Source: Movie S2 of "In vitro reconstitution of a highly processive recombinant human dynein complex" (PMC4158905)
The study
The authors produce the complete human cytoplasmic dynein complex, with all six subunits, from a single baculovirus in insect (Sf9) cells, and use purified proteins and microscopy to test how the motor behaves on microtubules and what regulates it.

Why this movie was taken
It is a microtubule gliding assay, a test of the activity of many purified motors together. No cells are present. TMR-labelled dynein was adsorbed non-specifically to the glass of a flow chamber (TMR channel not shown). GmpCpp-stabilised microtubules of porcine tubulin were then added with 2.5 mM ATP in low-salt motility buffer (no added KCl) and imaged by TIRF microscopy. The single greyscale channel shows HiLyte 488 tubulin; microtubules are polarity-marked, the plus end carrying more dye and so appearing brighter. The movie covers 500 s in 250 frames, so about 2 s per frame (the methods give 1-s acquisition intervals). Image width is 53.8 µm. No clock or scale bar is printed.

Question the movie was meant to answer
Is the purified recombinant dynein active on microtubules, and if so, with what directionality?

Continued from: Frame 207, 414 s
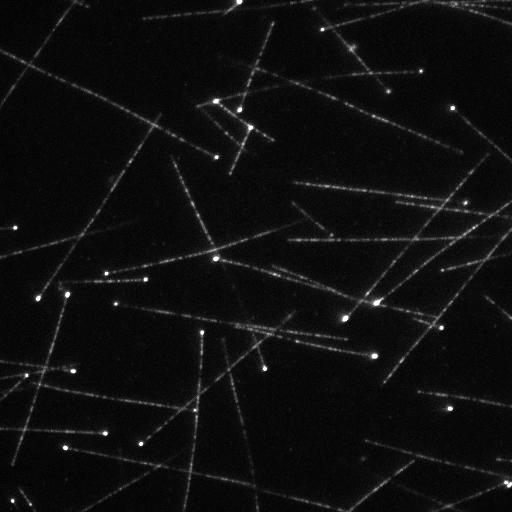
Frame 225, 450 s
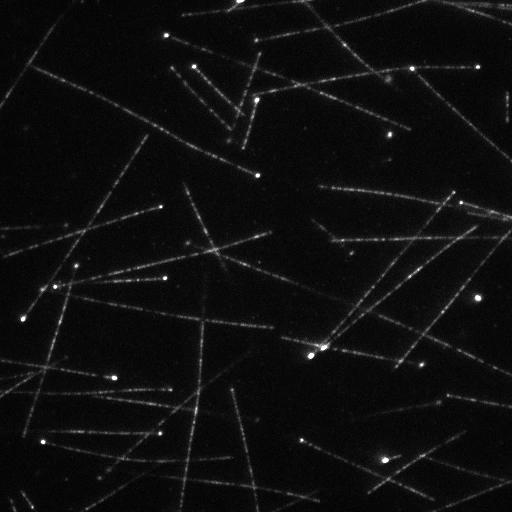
Surface dynein still glides microtubules plus end first without slowing: the fastest covered 7 to 8 µm in 36 s (0.2 to 0.22 µm/s). Two steep neighbours right of centre still show unequal drive. The trailing cap advanced about 7.2 µm and the leading one 5.3 µm, more than halving the gap as both crossed other filaments without stopping.

The long filament that had lost its cap was recaptured between 426 and 432 s. Its cap then advanced about 2.8 µm in 18 s, matching its rear, so dynein had kept driving it while its front floated.

Capture does not guarantee motion: at left, another front settled by 426 s, but its cap has since barely moved, probably held by a local obstacle or inactive motors. Nor is a long-held tip permanent. The isolated cap at lower right, fixed since about 8 s, broke loose at 415 s; a bright spot then jittered nearby, probably on a slack tether, and was gone by about 431 s. For some 400 s that contact had resisted release without propelling anything.

Near the bottom, what looked like one long filament separated sideways into two, one bowed behind its cap. At 419 s a brighter stretch still marked where their lattices overlapped, so these were most likely two superimposed microtubules diverging under unequal motor forces, not one that broke.

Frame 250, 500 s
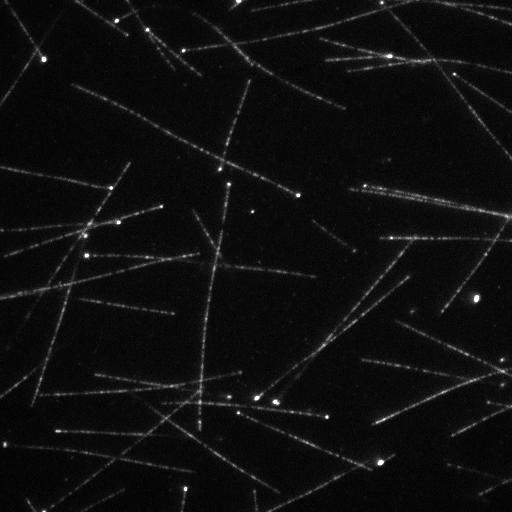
Surface dynein still glides microtubules plus end first without slowing. Left of centre, a recaptured front has advanced about 9.8 µm since 458 s (0.23 µm/s). At right, two antiparallel microtubules slide along a long shared stretch, one moving about 10 µm cap first and the other about 3 µm the opposite way.

A hindered tip again bends its filament. Near the top, a plus end stopped around 484 s close to another filament, yet its rear advanced nearly 2 µm more and the lattice behind the cap arched. Motors at the rear probably keep pushing against a blocked or stuck tip. At left, one capped filament stayed still while a neighbour crept past it, so resistance is local.

Binding remains reversible: one isolated cap left by about 466 s, and a filament of roughly 6 µm seen at 484 s was gone by 500 s. On balance, though, the surface has gained microtubules: the total length visible on the glass is now about a third greater than at the start, so landing has outpaced release.

Over 500 s, then, the recombinant dynein proved active, and its plus-end-leading gliding shows minus-end-directed force.

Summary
Surface-bound dynein should hydrolyse ATP and step toward microtubule minus ends, pushing each free filament plus end first. By 30 s most microtubules were gliding this way. The fastest kept to about 0.19 to 0.25 µm/s until 500 s and the typical mover to about 0.13 µm/s, with no sign of running down. Lattice speckles and both ends shifted together, so the filaments translated rather than grew.

Attachment was dynamic. Fronts lifted and were recaptured (197 to 213 s, 426 to 450 s), new filaments landed (about 137 to 149 s, 213 to 229 s), and others left (106 to 110 s, 351 to 355 s). Landing won: visible length on the glass rose by about a third. Rears kept gliding while fronts floated, so motors along part of the lattice suffice. Filaments held only at a tip barely moved until more lattice landed.

Drive was uneven: some neighbours moved at different speeds, and hindered tips made lattices bow (303 to 329 s, 484 to 500 s). Opposing plus ends usually passed each other (177, 293, 349 s). Two short filaments lay motionless on the glass, until about 140 s and from 166 to 391 s, and then glided, so local bonds can hold a filament against its motors. Inactive or misoriented dynein probably explains some drag, but motors were not visible.

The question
The purified dynein appears active and minus-end directed. Directionality is answered clearly: wherever a cap could be followed on a self-driven filament, the bright plus end led, from 0 to 30 s through to 458 to 500 s. The one cap seen moving backward (about 170 to 245 s) was riding an antiparallel neighbour. Antiparallel filaments moving in opposite directions exclude flow or drift. A contaminating plus-end-directed kinesin would push minus ends first.

Activity is shown for motor groups, but this movie alone lacks no-ATP and no-dynein controls, and the TMR channel is absent. It cannot show how a single dynein behaves: in later work, isolated human dynein was mostly autoinhibited and only diffusive or static on microtubules, yet still drove gliding when adsorbed to glass (PMC5473941). Some filaments never revealed a cap. Speeds assume 2 s per frame; at the methods' 1-s interval they would double.

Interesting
Partly lifted microtubules kept nearly full speed (114 to 137 s, 161 to 167 s, 307 to 329 s, 404 to 450 s). Gliding speed may depend little on motor number once enough are bound. I am fairly confident of the motion, less of the cause. Varying dynein density and plotting speed against attached length would test it.

Isolated plus ends stayed fixed, one for about 400 s before breaking loose at 415 s, yet some filaments began gliding when their lattice landed (137 to 149 s, 303 to 315 s). One or a few motors, or a nonspecific bond, may hold a tip without propelling it. Confidence is moderate. Two-colour imaging of TMR-dynein and tubulin, with motor-free and inactive-mutant surfaces, would separate these.

Some plus ends seemed stuck to moving neighbours: one was carried backward until 245 s, and another was towed from about 275 to 303 s and almost stopped when the neighbour moved on. Dynein released from the glass might crosslink microtubules, but tubulin end-sticking or entanglement is also possible. Confidence in the towing is fair, in its cause low. Washing out free dynein, adding salt and looking for TMR at the junctions would help.

